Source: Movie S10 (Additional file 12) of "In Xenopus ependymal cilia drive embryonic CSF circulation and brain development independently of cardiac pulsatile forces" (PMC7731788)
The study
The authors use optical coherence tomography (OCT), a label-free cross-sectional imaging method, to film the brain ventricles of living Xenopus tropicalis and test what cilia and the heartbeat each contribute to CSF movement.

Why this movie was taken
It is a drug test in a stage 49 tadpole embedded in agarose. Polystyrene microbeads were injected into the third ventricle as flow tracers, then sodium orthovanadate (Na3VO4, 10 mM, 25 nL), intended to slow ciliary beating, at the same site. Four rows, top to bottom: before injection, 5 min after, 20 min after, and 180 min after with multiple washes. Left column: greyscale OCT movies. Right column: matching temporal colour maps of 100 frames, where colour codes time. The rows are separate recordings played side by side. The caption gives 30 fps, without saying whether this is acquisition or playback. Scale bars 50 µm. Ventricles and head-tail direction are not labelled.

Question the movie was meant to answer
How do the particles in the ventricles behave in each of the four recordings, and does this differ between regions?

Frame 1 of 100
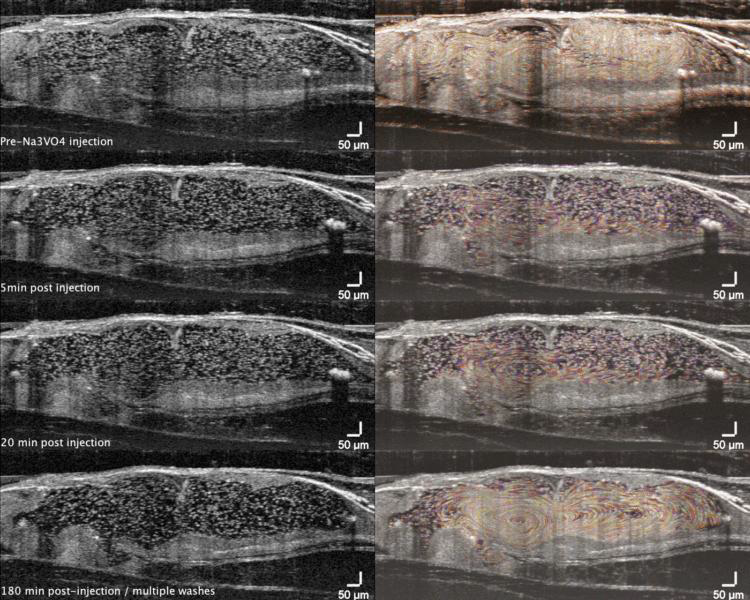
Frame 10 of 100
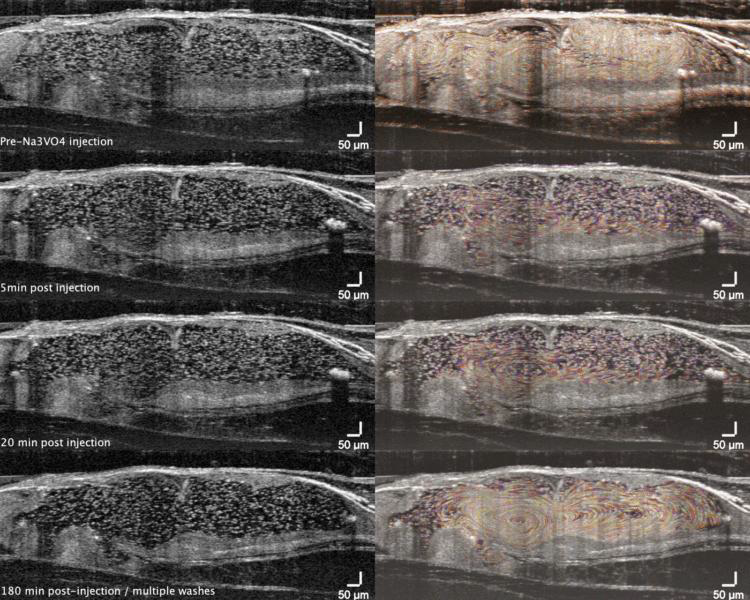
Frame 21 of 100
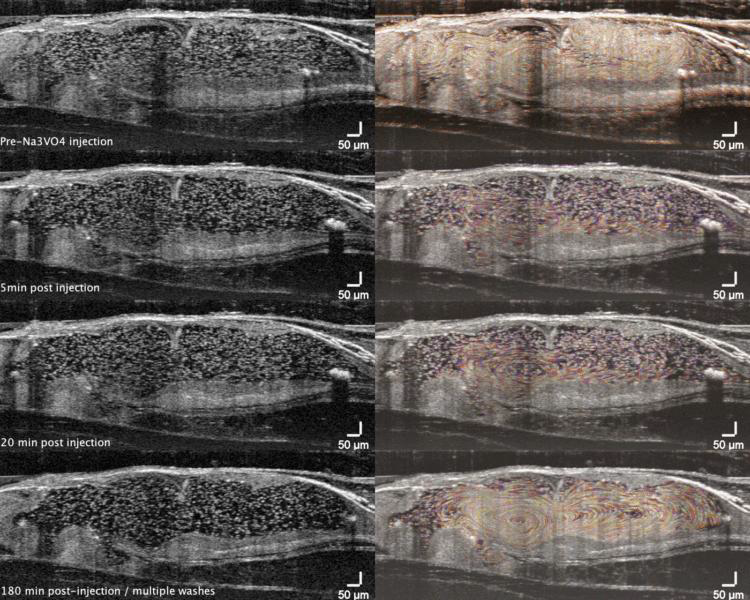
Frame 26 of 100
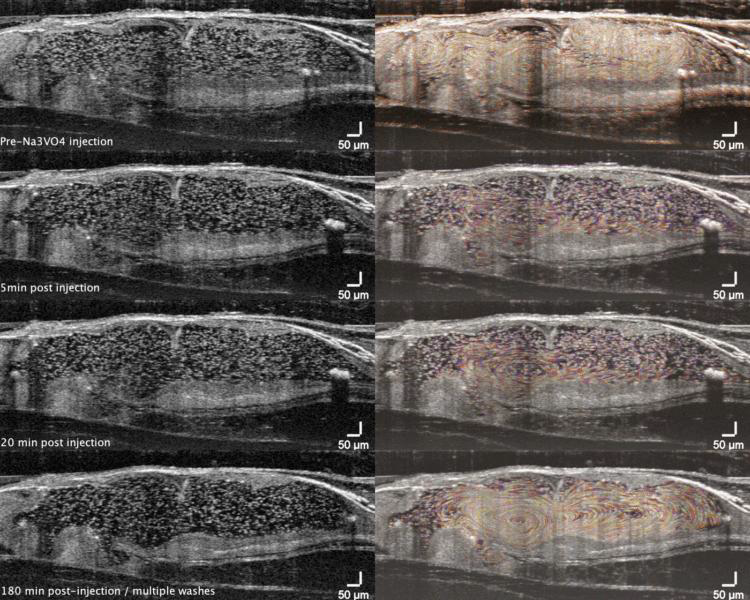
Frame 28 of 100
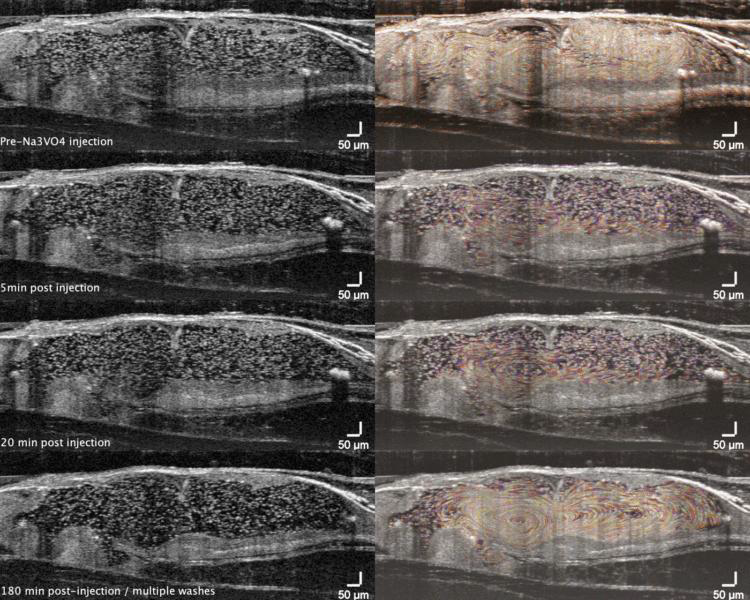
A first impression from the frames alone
The third ventricle stays nearly still after washing while strong circulation returns next door. Seen: before vanadate the third ventricle holds its own whorl. At 5 and 20 min its beads are almost stationary, and at 180 min its time map is still dotted while nested whorls fill the midbrain and fourth ventricles. Known: vanadate inhibits dynein, and it was injected here. Inference: a higher dose, needle injury, or slower clearance could each explain it. One untested idea is self-trapping: a chamber that loses its cilia also loses the stirring that would carry the drug away, so the block prolongs itself locally. A narrower opening to the midbrain ventricle in the 180 min slice is another possibility.

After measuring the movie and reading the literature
Front brain chamber stays still after drug washing
In one tadpole, three hours after a drug meant to slow cilia was injected and washed, fluid in the midbrain chamber had regained most of its speed, but fluid in the front part of the third ventricle, the chamber that was injected, barely moved.

What is missing comes first. No cilia were imaged, no vehicle-only second injection was followed, and no neighbouring plane is available. The cause of the stillness is therefore untested, and it comes from one vanadate tadpole.

What is seen is a strong regional difference. Before drug, beads above the thalamic bulge in the third ventricle moved at a median 36 µm/s. At 5 and 20 min they read like static tissue (1.8 and 1.7 µm/s), and at 180 min 3.9. A synthetic test recovers 3.3 µm/s, and half-recordings agree. The caudal third ventricle is not still. The midbrain regained 64-79% of its speed but the fourth ventricle only 21-27%, despite its vivid whorls in the colour map. The first reader was right about the rostral chamber and midbrain, not about the whole third ventricle or the fourth.

At 180 min, speed falls rostrally from the midbrain with a decay length of 50-52 µm, not caused by window blur; there was no comparable fall before drug. I infer that the midbrain whorl drags its neighbour, whose rostral part lacks its own drive. A simple Stokes estimate gives a shorter length, about 31 µm, so some weak caudal drive may remain.

The nickel movie only partly agrees. Its rostral tip is slow, but the box above the bulge regains 30% of baseline, so near-stillness there repeats in 0 of 1. Its fourth ventricle, far from the injection, regained even less (14-21%) and slowed between 20 and 180 min. Distance from the injection therefore does not predict recovery, which weakens the local-dose account. Beads without inhibitor left brisk third-ventricle flow in 1 of 1 movie measured.

Damage and a shifted slice remain open; third-ventricle flow differs between sides in Xenopus. The opening is not evidently narrower, and beads are not simply glued. Self-trapping is unlikely: I estimate a small ion diffuses across the chamber in about a minute, and a published model gives 348 s over 200 µm for a protein, against three hours.

The source says flow recovered with washes, captions say 'partially restored', and its Discussion does not compare chambers. Uneven flow loss is known in morphants, and regional paralysis has been modelled. My searches found no report of this uneven wash-out. What is left as new is modest: a measured regional shortfall in one animal, with a weaker nickel counterpart.

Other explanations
1. Damage or repeated handling of the third ventricle, about 20%. Against: pre-drug flow and S3 both follow one bead injection there and are brisk. For: no control for the second injection or three hours' handling.

2. Different or off-midline slice, about 15%. For: rows differ in morphology, and third-ventricle flow in Xenopus has left-right individual differences (PMC3350447). Against: all 6 post-injection recordings (2 animals) are slow at the rostral tip, and both baselines are not. Cannot be excluded without volumes.

3. Uneven recovery from weaker rostral drive, about 10%. For: the source's stage 46 caudorostral speed gradient. Against: the fourth ventricle, fastest there, is only at 21-27%.

4. Narrower opening, about 2%. Texture-based lumen height at x=92/100 is 133/130 µm at 180 min; earlier rows 189/130, 141/137, 148/159. Crude and one slice; sideways width is unseen.

5. Beads glued, about 2%. Best bead matches between recordings, 0.19 and 0.33 (tissue 0.72, 0.61), are near search noise, and beads decorrelate over 90 frames when tissue does not. Nickel 5-20 min gave a higher match, 0.44 (tissue 0.66). Slice changes weaken this test.

6. Self-trapping, about 1%. Inference from a textbook ion diffusion coefficient (about 1000 µm²/s): about a minute across 300 µm. A zebrafish model gives 348 s over 200 µm for a 26 kDa protein, and says diffusion balances advection where cilia are inactive. The drug was not traced, and tissue-bound drug is a different dose question.

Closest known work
Nearest: PMC7731788 (source, opened): same movie, partial recovery stated, chambers not compared. PMC12344991 (opened): zebrafish model of region-by-region cilia paralysis; chamber flow depends on which cilia work; no drug or wash-out. PMC6470164 (opened in passages): morphants lose FFs 1-4 while FF5 stays partly intact, so uneven flow loss is known; genetic, no recovery. PMC3350447 (opened in passages): bead flow at stage 47-49, left-right differences in the third ventricle. PMC3848805 (opened in passages): regional ciliation. PMC6345627 could not be opened; known only through citations. Left as new: the measured uneven state 180 min after vanadate in one tadpole, with a weaker nickel counterpart.

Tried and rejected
First PIV script gave no output, rewritten. A decay-fit script failed, rerun with a synthetic control. My earlier statement that the decay length was an upper, blur-limited estimate is withdrawn: the synthetic control shows little blur at 50 µm. 'Staggered recovery' and 'injection site explains it' are also withdrawn: there is one wash time point, and nickel's fourth ventricle recovers less than its third. A whole-third-ventricle average was rejected because speed varies more than tenfold across it. Drift, repeated frames, glued beads and a clearly narrower opening were tested and not supported. S9 and S4 were not available to open.

